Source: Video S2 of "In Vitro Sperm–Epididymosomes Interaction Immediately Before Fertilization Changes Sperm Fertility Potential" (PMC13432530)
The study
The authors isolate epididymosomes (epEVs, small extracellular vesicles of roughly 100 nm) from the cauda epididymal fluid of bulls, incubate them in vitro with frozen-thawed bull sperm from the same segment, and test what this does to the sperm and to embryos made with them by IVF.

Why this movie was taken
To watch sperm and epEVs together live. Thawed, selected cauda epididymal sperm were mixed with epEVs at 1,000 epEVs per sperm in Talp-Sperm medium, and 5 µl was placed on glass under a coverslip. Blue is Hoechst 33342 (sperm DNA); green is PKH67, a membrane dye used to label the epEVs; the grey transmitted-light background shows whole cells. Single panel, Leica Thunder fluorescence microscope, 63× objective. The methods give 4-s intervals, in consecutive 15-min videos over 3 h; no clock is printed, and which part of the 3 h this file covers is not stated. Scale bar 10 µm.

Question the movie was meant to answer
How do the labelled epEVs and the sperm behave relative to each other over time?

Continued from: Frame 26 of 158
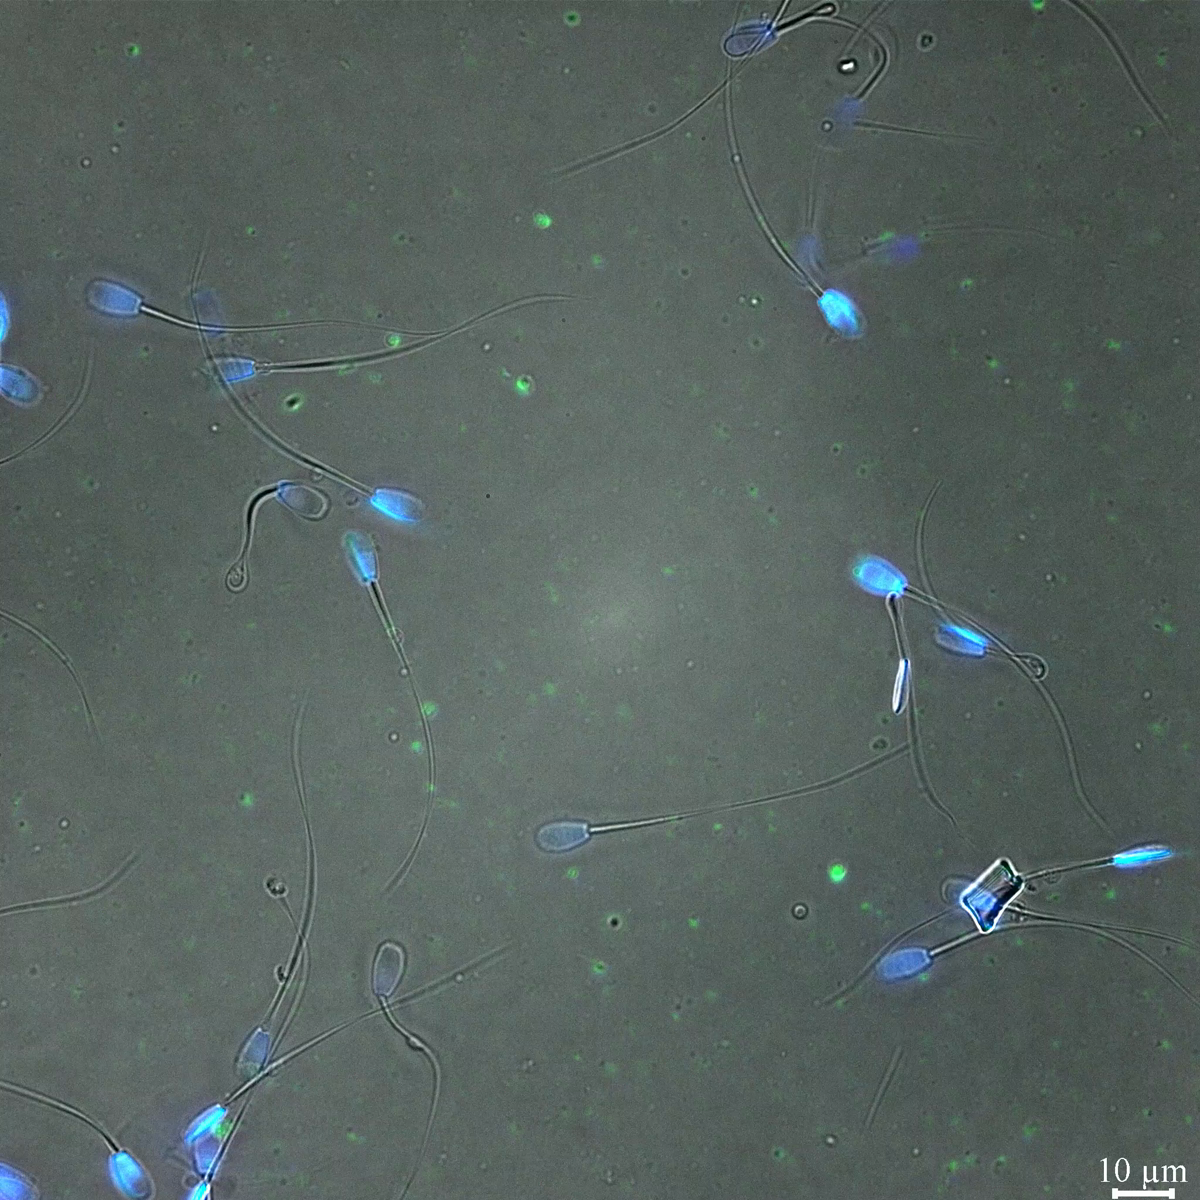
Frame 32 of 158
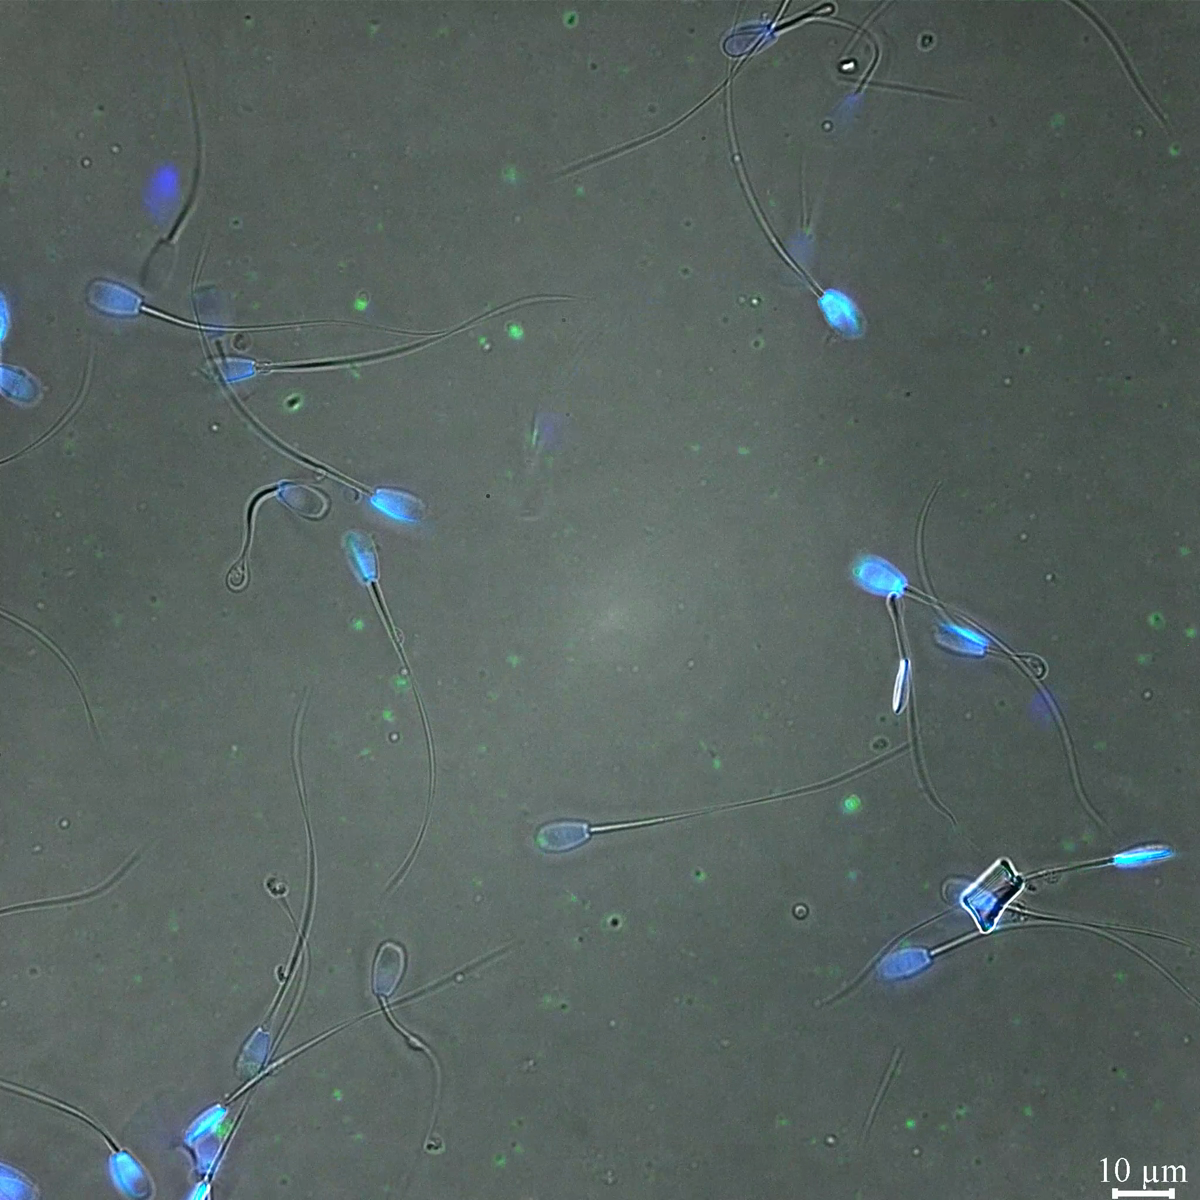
Swimming sperm differ in whether they visibly carry PKH67 signal. The likely carrier turns smoothly from leftward to downward, covering about 70 µm at roughly 3 µm/s by the nominal interval. PKH67 signal again lies just ahead of its DNA at the end, so the label withstands turning as well as straight swimming. A second sperm enters at upper left, advancing head-first at similar speed, without clear PKH67 signal. If autofluorescence explained the label, both should probably show it, although this cell's head is blurred. Its DNA appears where its head outline was one frame earlier, which supports sequential recording as the cause of these offsets.

The other free cluster near the central-left flagellum now crosses its image and continues into the medium, so proximity again produces no lasting capture. Flow keeps carrying free clusters about 9–12 µm in 24 s, while the spot on the lower-left sperm cluster stays put.

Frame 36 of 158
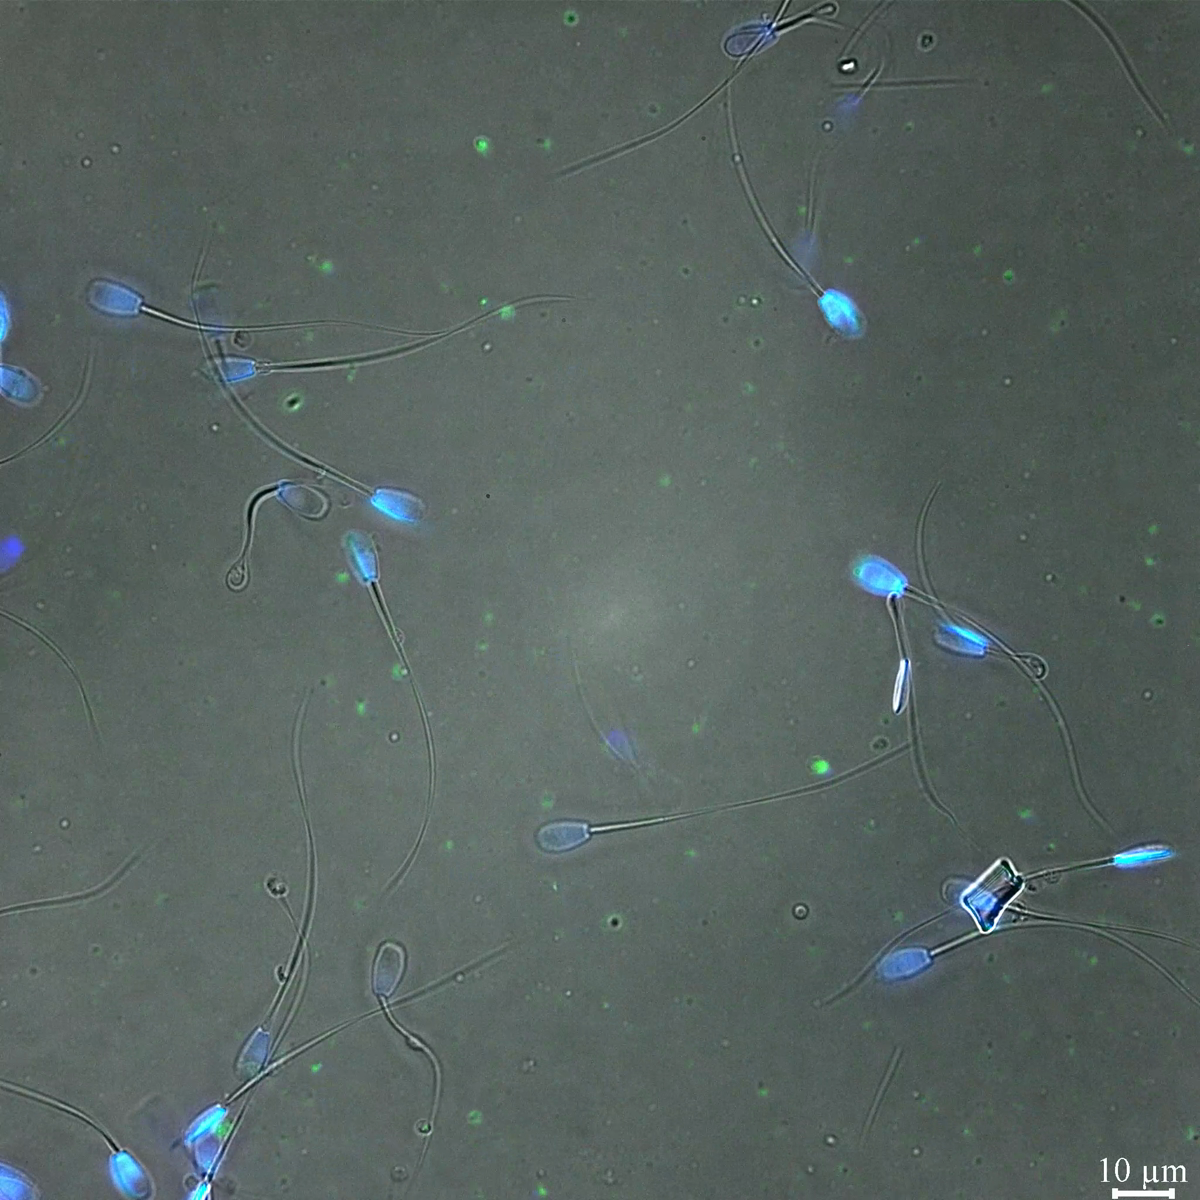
The sperm set their own courses while flow carries the free epEV clusters. The likely carrier keeps turning in the same sense and covers about 57 µm; PKH67 signal is now too faint or blurred at its head to confirm continued binding. The upper-left swimmer travels about 65 µm, passing across the image of an immobile sperm without shifting it, and still shows no clear PKH67 signal. They curve in opposite senses, so shared flow is not steering them. Both take longer steps in the last two intervals, about 16–20 µm against 11–13 µm, so uneven frame timing is as likely as a change in flagellar beating.

The bright cluster that left the lower-right head now crosses a stationary sperm's flagellum and drifts on, again without capture. Another cluster, near the upper-left flagella, moves only about 3–5 µm while a neighbour moves 8–9 µm, and now borders a flagellum. It may be starting to attach, or it may lie in slower fluid. The lower-left spot stays put.

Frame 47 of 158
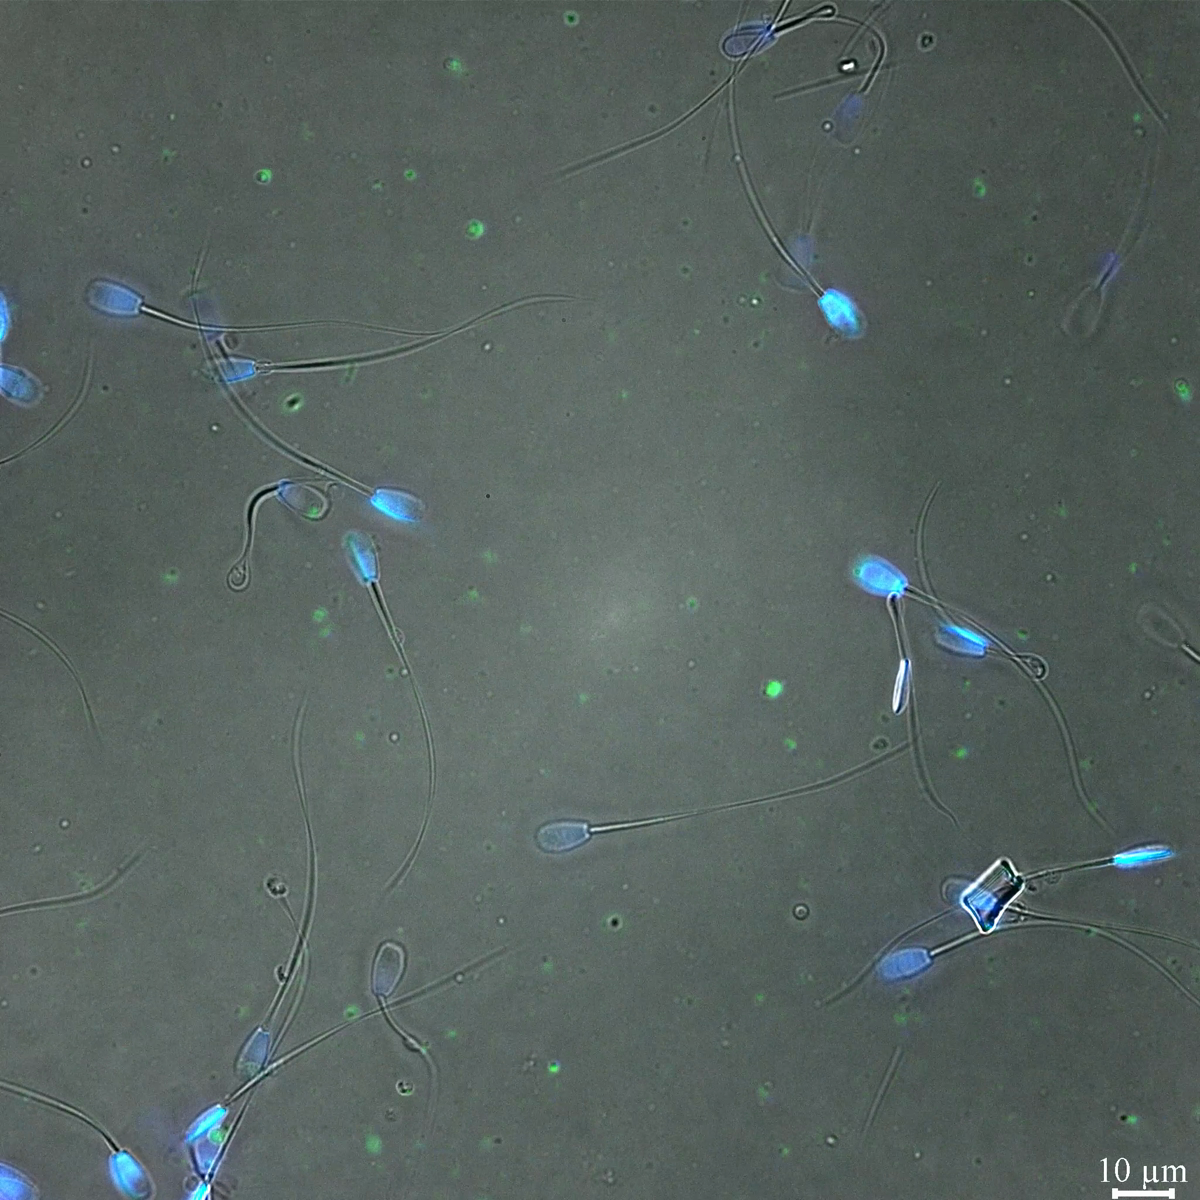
The sperm that carries PKH67 signal is closing a wide loop while flow moves the free epEV clusters. It covers about 105 µm in 36 s, near 3 µm/s by the nominal interval, keeps turning in the same sense, passes the lower-right group without shifting it and leaves at the right edge. The first carrier passed this group and left view before one entered from the right, so the two are probably a single circling cell. A persistently asymmetric beat near the glass could produce such a loop. PKH67 signal again lies just ahead of its DNA at several steps, clearly beside the lower-right group and just before it leaves, so its fading before this interval was probably loss of focus rather than loss of label.

A sharply focused head appears at the right edge one step later, pointing back across the field, but without clear label, so it may be a different cell. Another sperm enters head-first at upper right, also without clear label.

The cluster bordering the upper-left flagellum was not attaching: it moves away by about 15 µm in 44 s, like the bright cluster and other free ones. Slower local fluid or weak, brief contact explains its pause better than lasting capture. The lower-left spot still resists this drift.

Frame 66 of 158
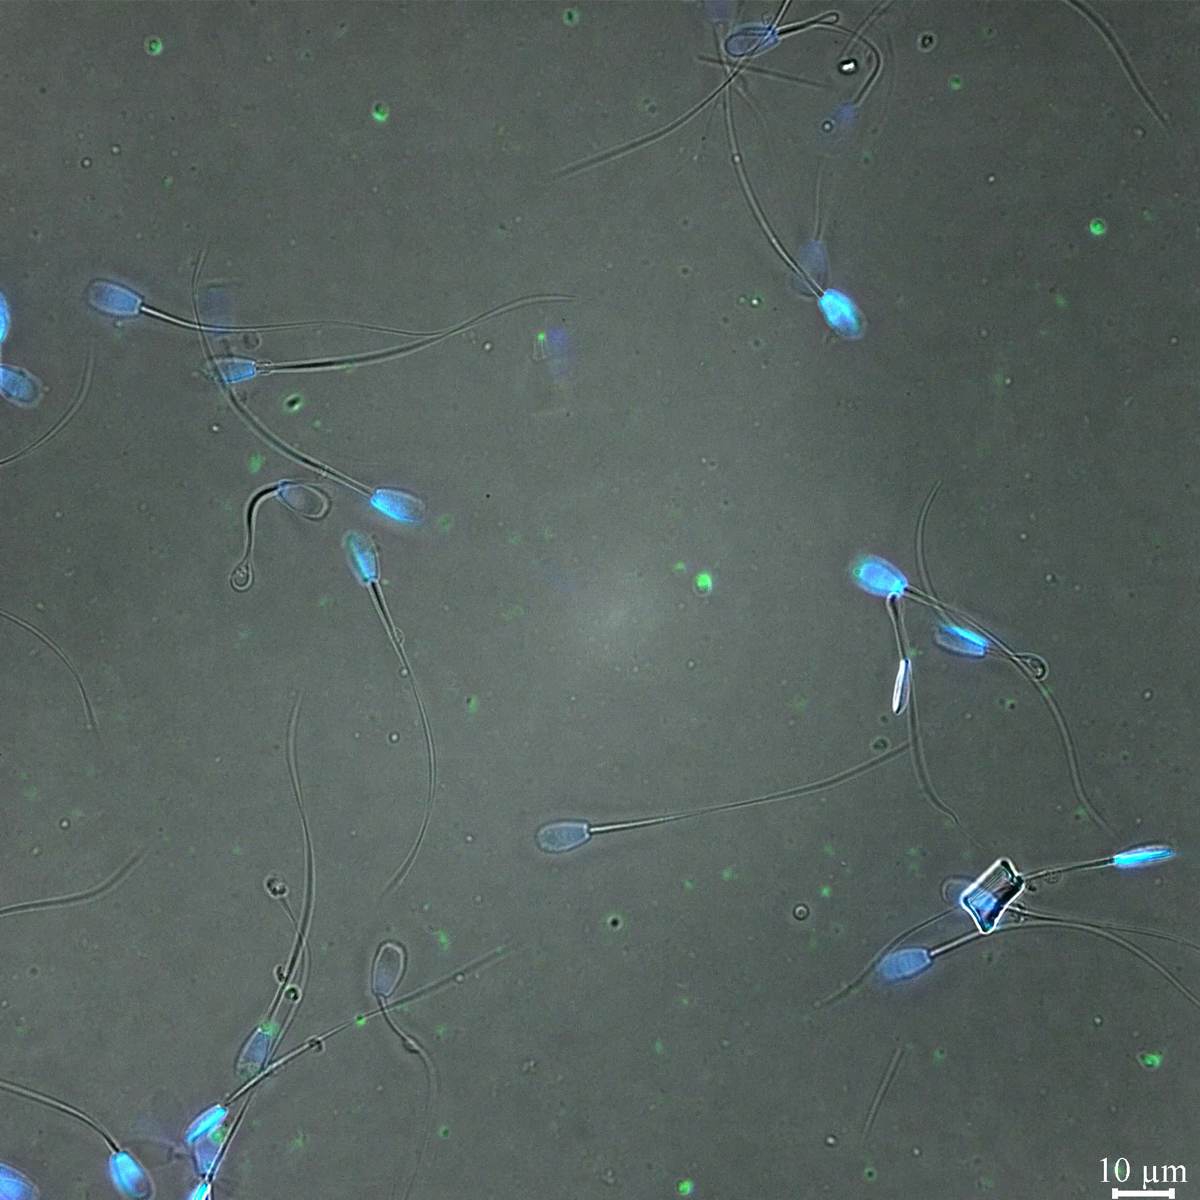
A sperm that is probably the earlier carrier swims back in at upper right about 16 s into this interval, still with PKH67 signal. It reappears about 20 s after that cell left at the right edge, turns in the same sense and shows PKH67 signal beside its DNA at nearly every step. It covers about 120 µm in 56 s while slowing from about 3 to 2 µm/s by the nominal interval. As it slows, the offset between channels shrinks and the signal resolves into a compact spot close behind the head, near the neck. At least two other swimmers cross the field on curving paths without clear label, including the head that had appeared at the right edge, so the signal is not a general feature of moving sperm. That favours a bound epEV cluster over autofluorescence.

Flow carries free clusters about 20–27 µm in 76 s, in the same direction but slightly slower than before. PKH67 signal that overlapped the coiled sperm's head is gone, suggesting another transient encounter. By contrast, the lower-left spot persists, and two immobile heads, at centre-left and centre-right, keep PKH67-channel signal toward their tips, over the acrosomal region, with a small compact spot on the second. In bull sperm frozen with labelled epEVs, signal was reported mainly over the acrosome and midpiece, but some also appeared in dye-only controls (PMC13420828). Retained epEV dye, dye aggregates or autofluorescence therefore all remain possible.

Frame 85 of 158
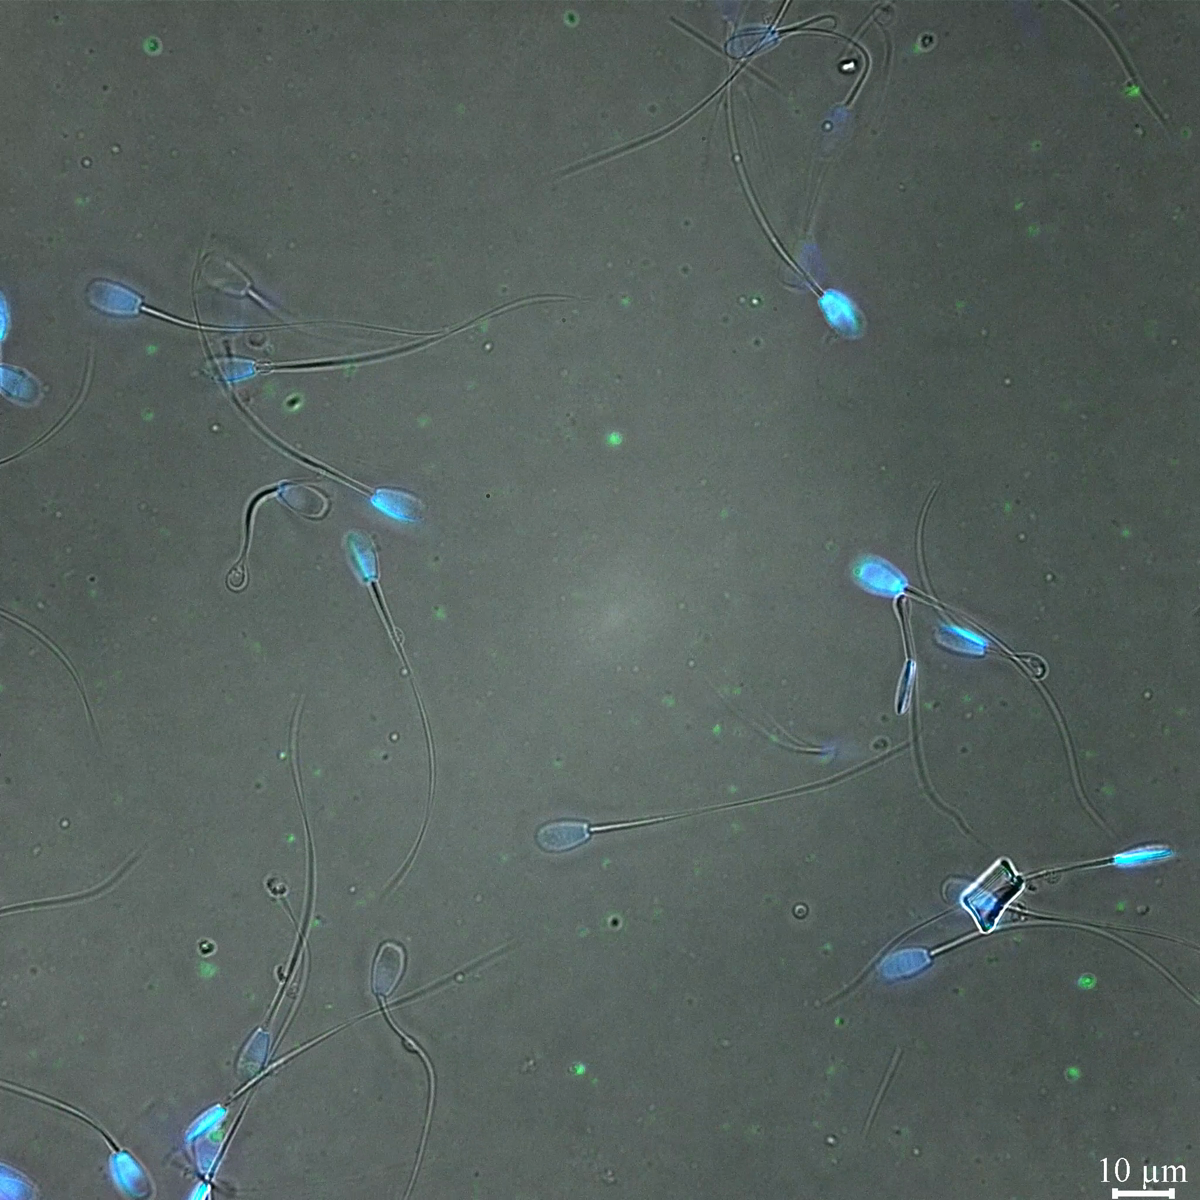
The PKH67 spot travels with the slow, blurred sperm through most of this interval, strong evidence that an epEV cluster is bound to it. The spot keeps to the same side of the neck, just behind the head, over roughly 90 µm of curving travel in 76 s. It dims in the middle and again at the end, when the head blurs, and it is briefly confused with free spots crossing the tail, but it is clear again shortly before the end. Because the cell now moves only a few micrometres between frames, channel offset is small, so this position is more trustworthy than in the faster swims.

This sperm has slowed from about 2 to about 1 µm/s by the nominal interval. Weakening beat or surface drag could explain this; nothing here links it to the vesicles. Another crosses to the upper left at about 3 µm/s, curving the opposite way, without clear label.

The bright free cluster drifts about 28 µm overall but nearly stops midway with no visible sperm nearby, so brief pauses need not mean binding. Spots on a lower-left head and flagellum are gone, while the persistent lower-left spot and weak acrosomal-region signals remain.

